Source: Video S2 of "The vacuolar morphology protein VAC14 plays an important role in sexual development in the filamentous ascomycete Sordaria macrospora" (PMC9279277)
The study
VAC14 is the scaffold subunit of the conserved Fab1/PIKfyve complex, which controls the amount of the membrane lipid PtdIns(3,5)P2. The authors made a partial deletion of the vac14 gene, examined the mutant through its life cycle, and studied where the protein is located.

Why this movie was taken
It is one of a pair of time lapses of growing hyphae, wild type (S1) and the vac14 deletion strain (S2). By file order this is the deletion strain; the frames carry no strain label. Nuclei are red (histone 2B fused to tdTomato), overlaid on a grey differential interference contrast image, which shows the hyphal outline and contents without a stain. Single panel with black side bars; the tip points down. Grown 24 h on BMM agarose at 27 °C; stated recording interval 5 s, no clock printed. The methods give 20 min of recording, but the file has only 63 frames, so the total time shown is uncertain. Scale bar 20 µm.

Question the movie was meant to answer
How are nuclei and other visible contents arranged in the growing hyphal tip of this strain, and how does the tip grow?

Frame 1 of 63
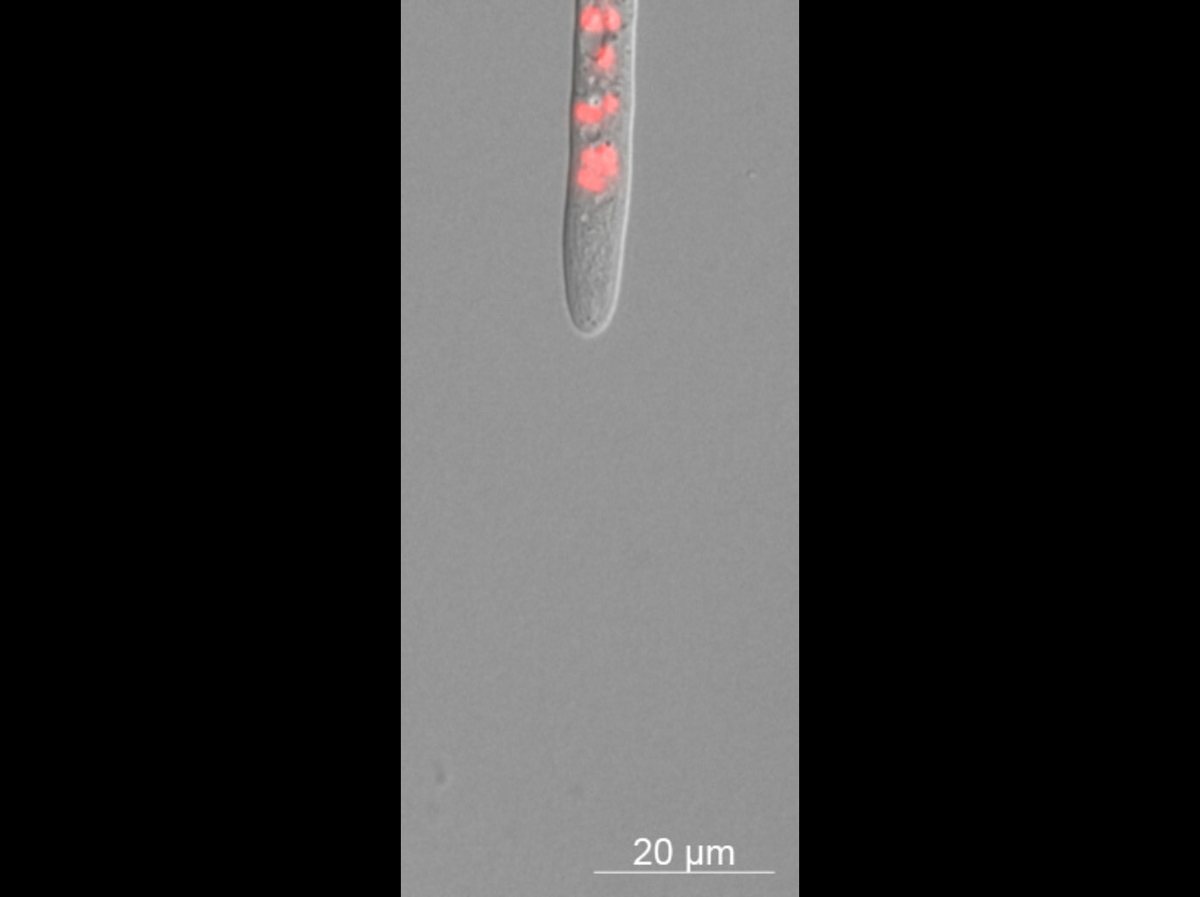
This is the leading compartment of a growing hypha, a multinucleate tube that elongates only at its dome. In filamentous fungi generally, microtubule motors and actin carry secretory vesicles to an apical cluster, the Spitzenkörper, whose exocytosis adds membrane and wall-building enzymes while turgor pushes the soft dome outward. Nuclei and organelles must keep pace, carried by motors and bulk cytoplasmic flow. VAC14 scaffolds the complex that makes PtdIns(3,5)P2, a lipid that controls the size and fission of vacuoles and endosomes. Enlarged vacuoles are the hallmark of losing this lipid from yeast to mammals [PMC12594618], so the movie asks whether a hypha probably lacking VAC14 can still order its contents and extend.

The hypha looks intact and polarised, about 7 µm wide behind a smooth, tapered dome. H2B-tdTomato marks several nuclei lying close together in groups, the foremost a lobed cluster of probably several nuclei. They stop roughly 16 µm short of the apex, leaving a nucleus-free zone of finely granular, faintly lengthwise-streaked cytoplasm, as expected of a tip reserved for vesicle traffic. Small round bodies, possibly vacuoles, prevacuolar compartments or lipid droplets, sit among the nuclei, and a few dark granules lie just under the dome; no giant vacuole fills the tip. One frame cannot show whether it is growing.

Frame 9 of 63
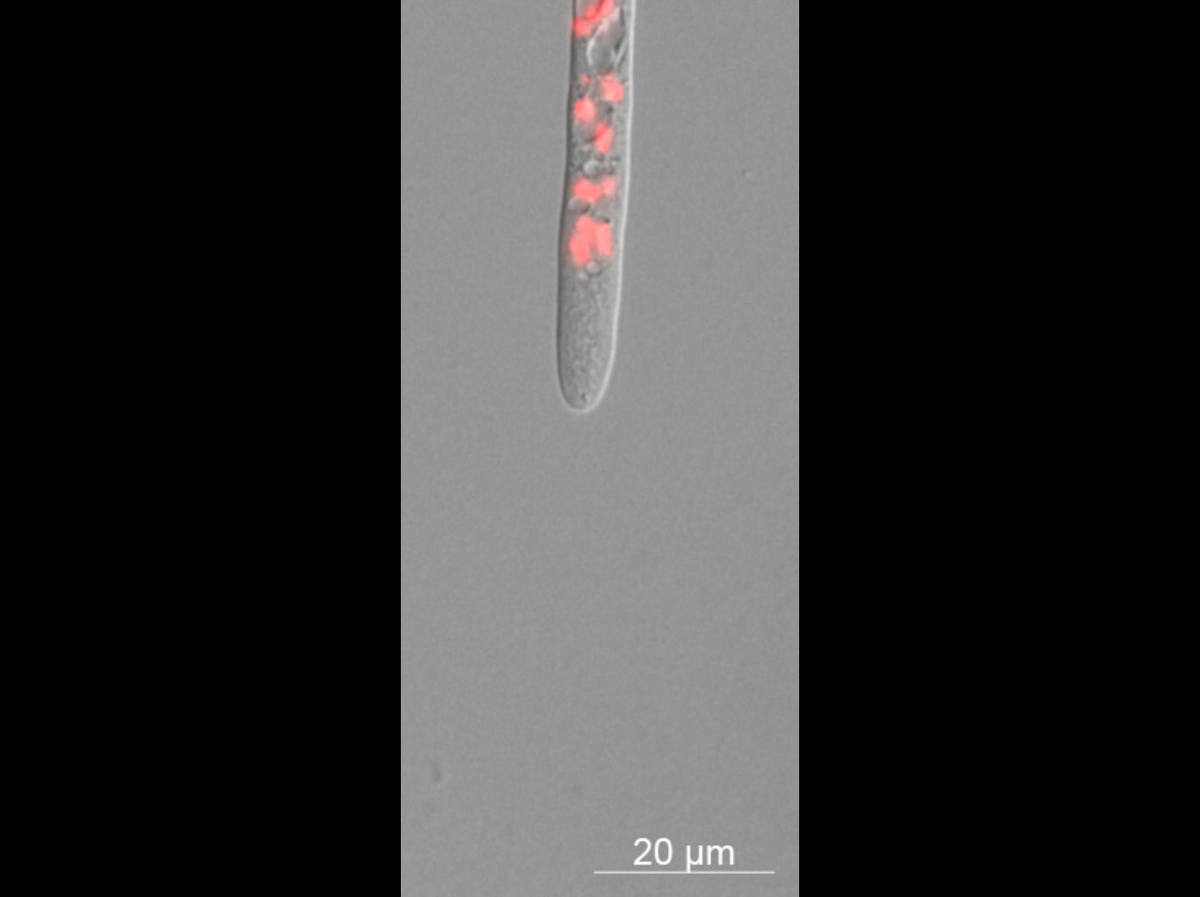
The hypha is growing actively: its apex advances about 8.5 µm in steady steps of roughly 1 µm per frame, while debris outside shows no matching lengthwise drift. The dome keeps its taper and the tube behind it stays about 7 µm wide, so wall delivery and turgor-driven expansion are probably balanced. A small dark spot stays just behind the apex, possibly part of the Spitzenkörper.

The foremost nuclei advance almost as far as the apex, keeping the nucleus-free zone near 16 µm, and the groups behind follow in order. The leading cluster loosens into elongated lobes, probably separate nuclei. Round bodies between the groups move along too, suggesting bulk flow, but a bright granule ahead of the cluster advances only about 6 µm and is nearly overtaken. Transport is therefore not one rigid flow; motors probably adjust nuclear position.

A large, clear, vacuole-like body has entered view between the rear nuclei. Without wild type, it cannot be called a mutant defect.

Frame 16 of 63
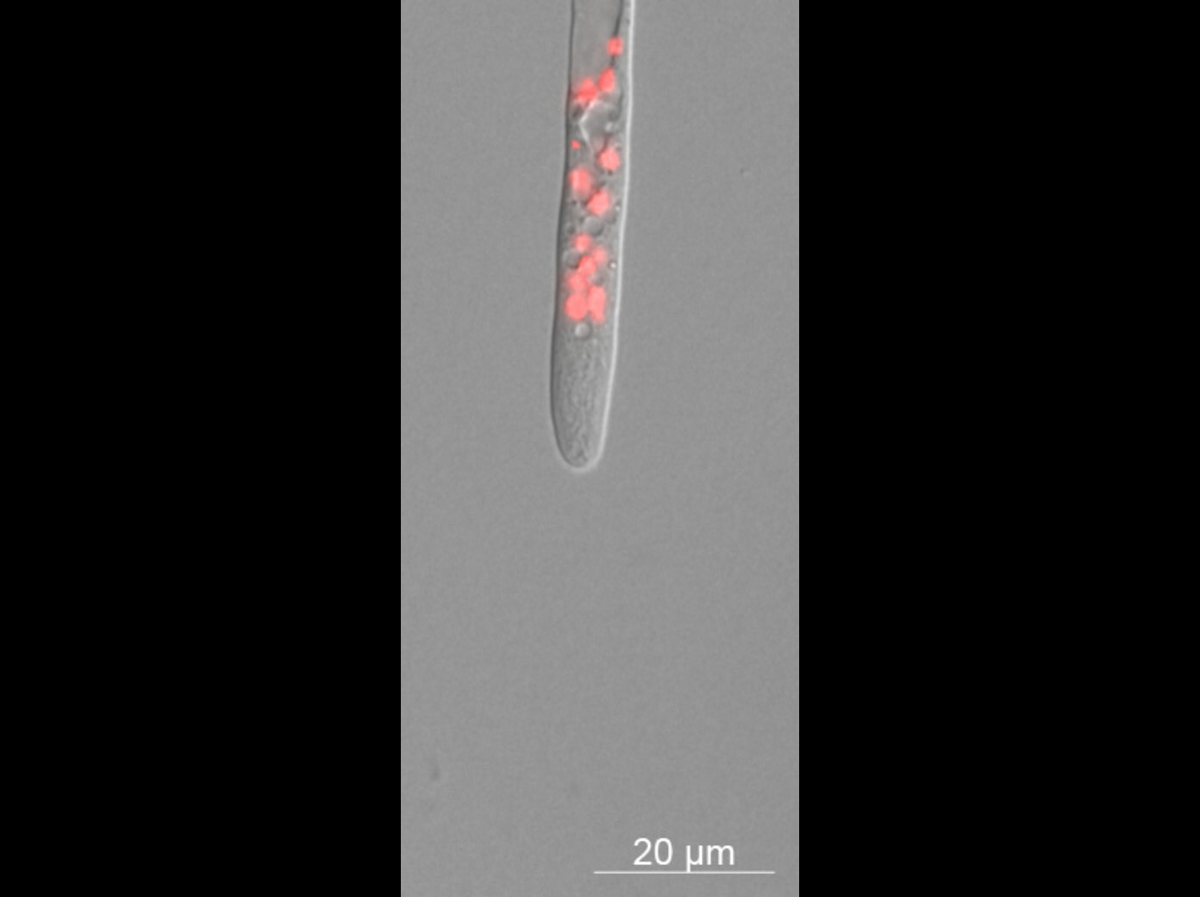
The rear nuclei and organelles now move forward faster than the tip grows, so the nuclear train is compacting. The apex adds about 6.5 µm, just under 1 µm per frame on average but slower in the last step or two, and the foremost nuclei match it, holding the nucleus-free zone near 16 to 17 µm. The groups behind advance about 7 to 9 µm. The second group loosens into separate nuclei, and its foremost members close up against the leading cluster. This is rearrangement, with no sign of mitosis. Bulk flow toward the apex probably carries the contents, while motors or the cytoskeleton may limit how near the apex the nuclei come.

Small bodies at the front of the cluster do not all share this motion. The bright granule reaches the nuclear edge and is lost from view there, whereas a round body is masked by the cluster for a frame or two and then reappears ahead of it.

The large clear body moves forward with the rear nuclei. Behind it appears a smooth, possibly vacuolar region, with one nucleus confined along the hyphal side. Polarised growth continues.

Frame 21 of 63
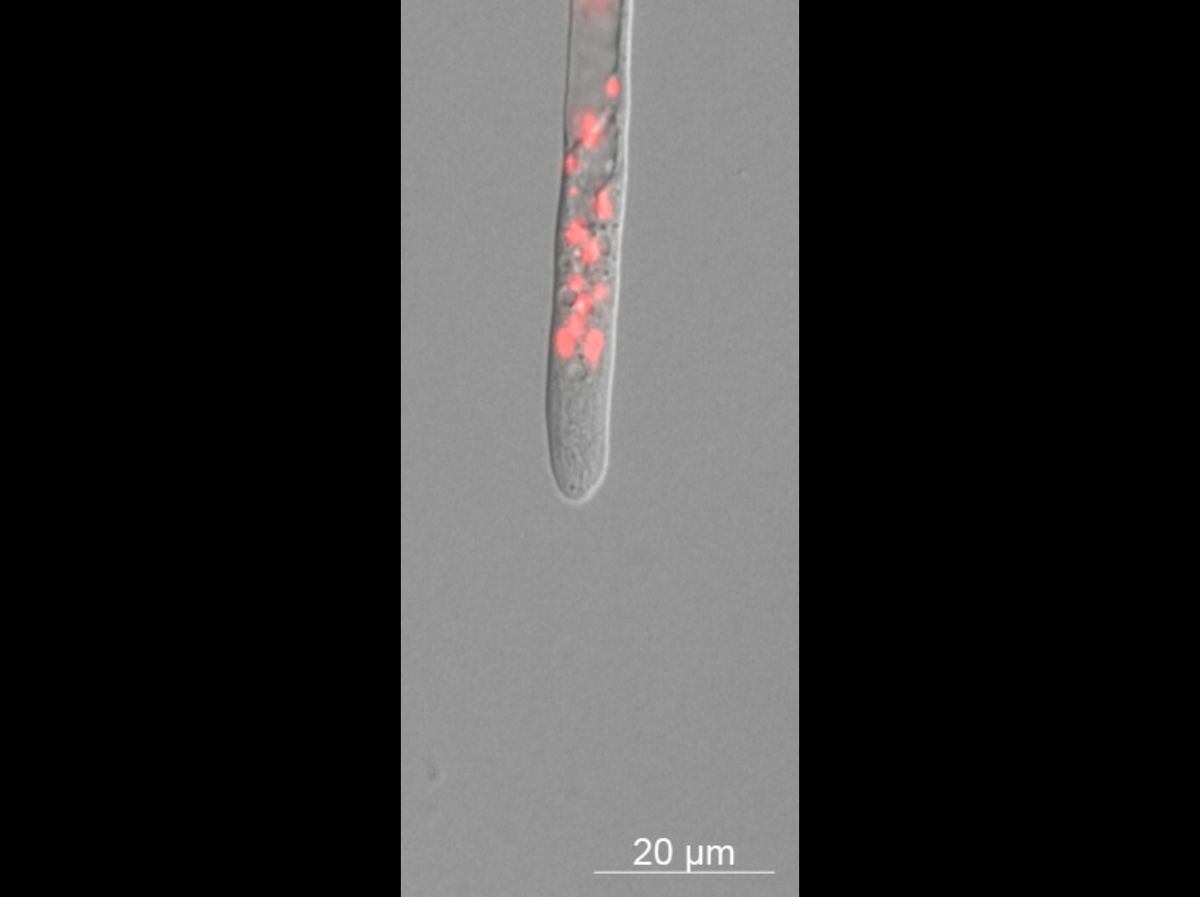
The hypha briefly slows and reshapes its apex while its contents keep moving forward, so the nuclear front gains on the tip. The apex adds only about 3.6 µm, roughly 0.7 µm per frame and nearer 0.6 at first, against about 1 before. During the slowing the dome broadens and flattens and its dark spot shifts and becomes indistinct. By the end of the interval a narrower tip bulges from one side of the flattened dome, leaving a shoulder on the other flank, and the spot is distinct again inside the new tip. A temporary dispersal or relocation of the Spitzenkörper would explain this. In Neurospora branching at the apex on agar, extension also drops while the Spitzenkörper is absent [PMC6613077].

The foremost nuclei advance 4 to 5 µm and one draws out a short beak, so the nucleus-free zone shrinks from about 17 to 15.5 µm and any limit on nuclear position is not a fixed distance. Inflow continuing behind a slower tip would explain this, although motors could contribute. The nuclei just behind gain about 4.5 µm and the next group 5 to 6 µm. Farther back, one nucleus slips along the hyphal side past the large clear body, which probably narrows the cytoplasmic path. More of the smooth, vacuole-like region enters behind the rearmost nuclei, followed by a blurred nuclear signal, so it appears to be a long compartment carried tipward.

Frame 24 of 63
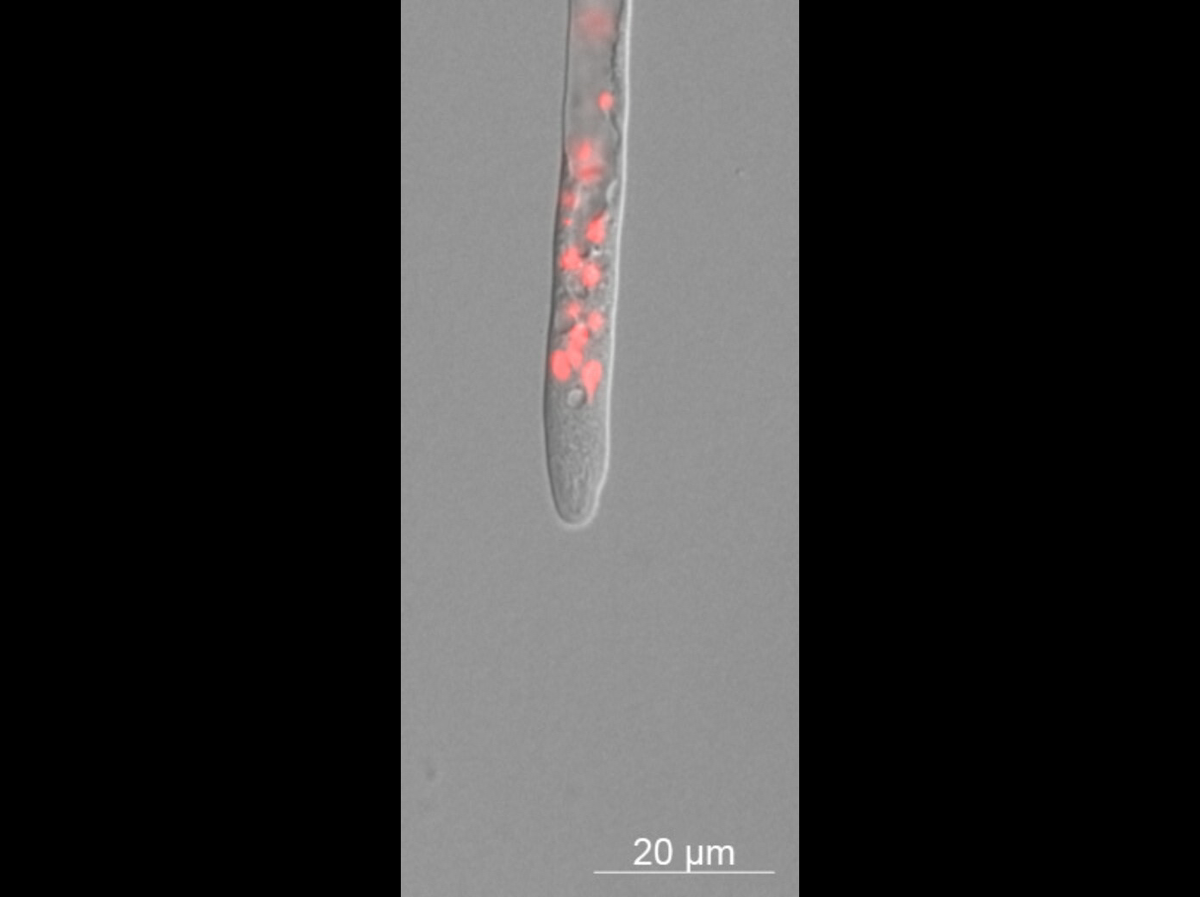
The reshaped apex resumes its pace, so expansion is probably focused onto a smaller, off-centre area. The shoulder on one flank sharpens as a narrower tip grows out beyond it, and a shallow notch forms about 4 µm behind the apex. The apex gains almost 3 µm and recovers to about 0.9 µm per frame. A shift in where vesicles fuse, perhaps with the Spitzenkörper, could explain this; the dark apical spot is visible in the new tip at first, then hard to make out. The shoulder is too small to call a branch.

One leading nucleus pulls ahead, its beak drawn out further toward the tip. It moves about 3.5 µm and its point passes the round body in front, while its neighbour gains only about 2.5 µm, roughly keeping pace with the apex. The nucleus-free zone shortens to about 14 µm. This difference suggests a motor pulling that nucleus, although local flow could also stretch it.

Farther back, the nucleus beside the smooth region almost stalls before moving again, while the cluster ahead keeps advancing, so inflow is uneven across the hypha.

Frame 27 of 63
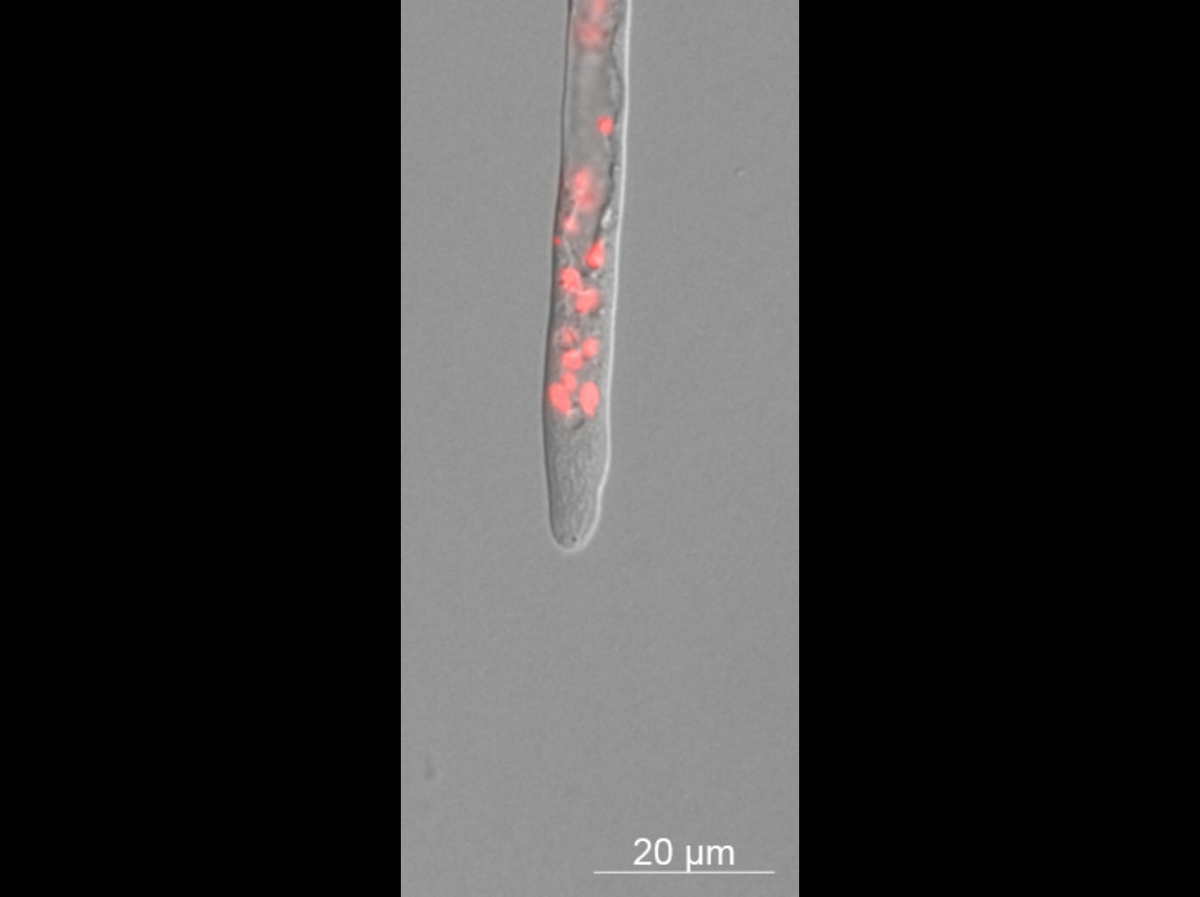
The narrowed tip is now established as the growing end. The apex gains about 2.6 µm, still about 0.9 µm per frame, while the shoulder stays where it formed and is left behind on the flank. The wall there creeps outward by only about 0.2 µm, so its expansion has nearly ceased while growth continues from a tip about 6 µm wide, against about 7.5 µm at the shoulder. The dark apical spot is distinct again just behind the new dome, consistent with a Spitzenkörper feeding that smaller area.

The pointed leading nucleus loses most of its beak and becomes more oval. Its point advances less than 2 µm while its neighbour moves about 3.5 µm and draws level, so the nucleus-free zone returns to about 15 µm. The pull or local flow that stretched it was therefore transient.

Farther back, the nucleus beside the smooth region moves steadily again. A large, smooth, probably vacuolar compartment with a tapered front is carried tipward, with nuclei and granular cytoplasm confined along its sides. Even so, extension has not slowed.

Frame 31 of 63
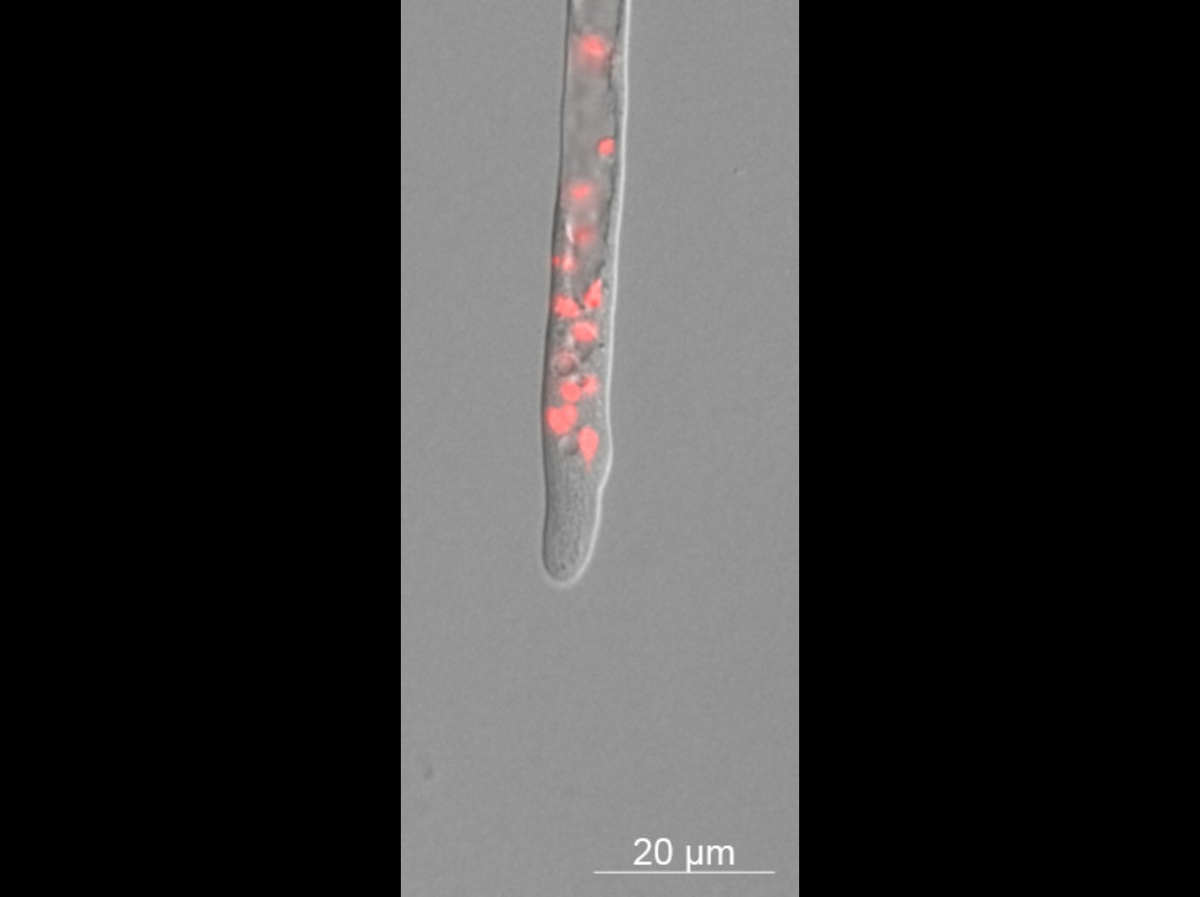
The tip keeps extending at a similar rate, but the nuclei just behind it no longer advance together, so individual nuclei are being positioned separately. The apex gains nearly 4 µm, about 1 µm per frame. Its path tilts slightly away from the flank with the shoulder, which stays in place and creeps outward by only about 0.3 µm as the narrower dome moves on, as expected if wall expansion is concentrated off-centre.

The leading nucleus on the shoulder side moves about 5 µm and grows a new beak toward the apex, while its neighbour gains only 2 to 2.5 µm and the round body between them about 3 µm. Because stretching recurs rather than being a single transient, intermittent motor pulling is more likely, though local shear remains possible. The nucleus-free zone is now lopsided, about 13 to 14 µm long on one side and 16 to 17 µm on the other.

Most groups behind gain 3 to 4 µm. The nucleus beside the large smooth region jumps almost 2 µm, then nearly stalls, so inflow there is again intermittent without slowing the tip.

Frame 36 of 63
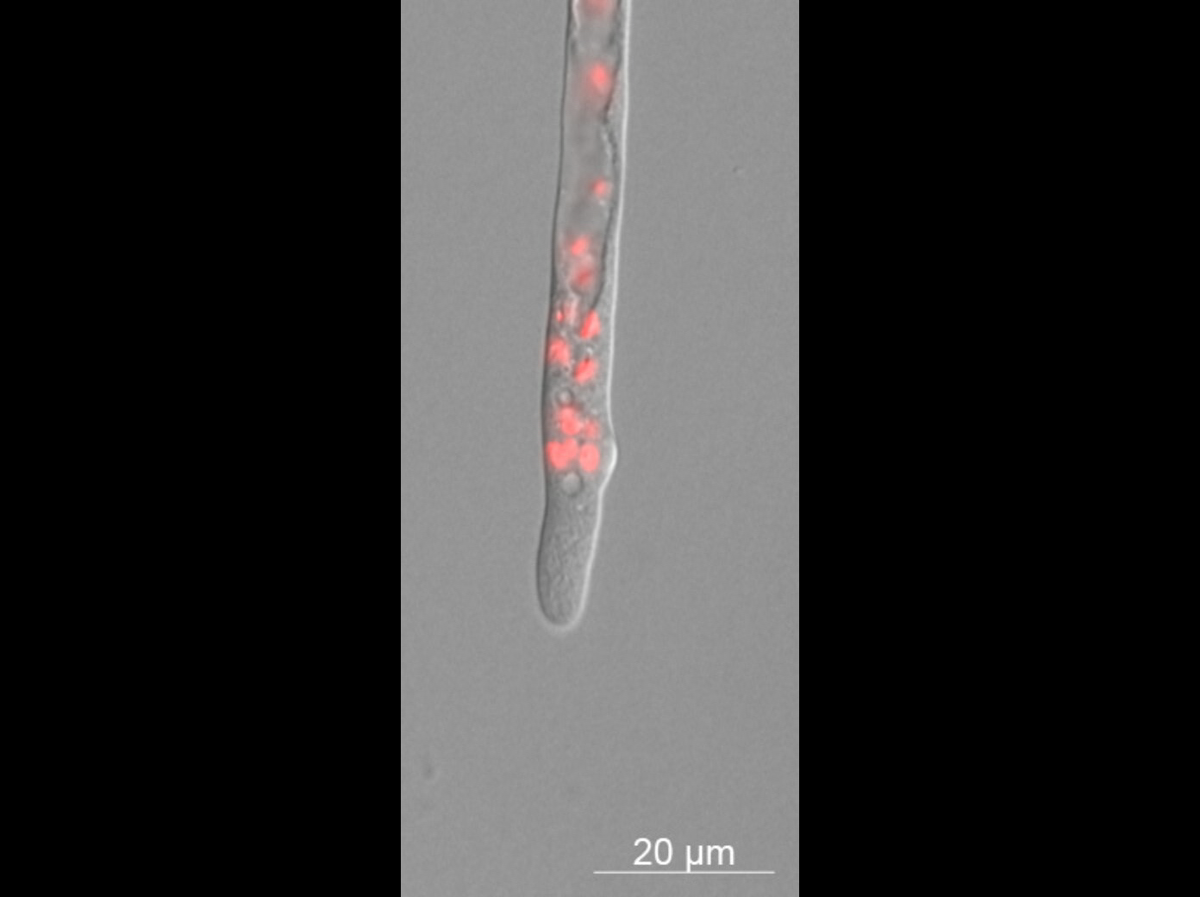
The hypha appears to be starting a second, weaker site of wall expansion while its main tip keeps extending. The apex gains about 5 µm, roughly 1 µm per frame, yet the shoulder, now well behind it, swells outward by about 0.5 µm into a rounded bump, faster than its earlier slow creep. Some vesicle delivery or local wall softening probably persists or resumes there. It may be an early branch, but the bump is still too small to be sure.

The leading nucleus beside the shoulder loses its beak early and advances only about 2 µm, while its neighbour gains about 4 µm and draws level. Both lag the apex, so the nucleus-free zone evens out and lengthens to about 18 µm. The round body leads them by keeping closer to the tip's pace, as expected if the pull on that nucleus eased.

Several rear nuclei gain 5 to 6 µm as the smooth compartment's tapered front closes on the second group, so contents still compact from behind.

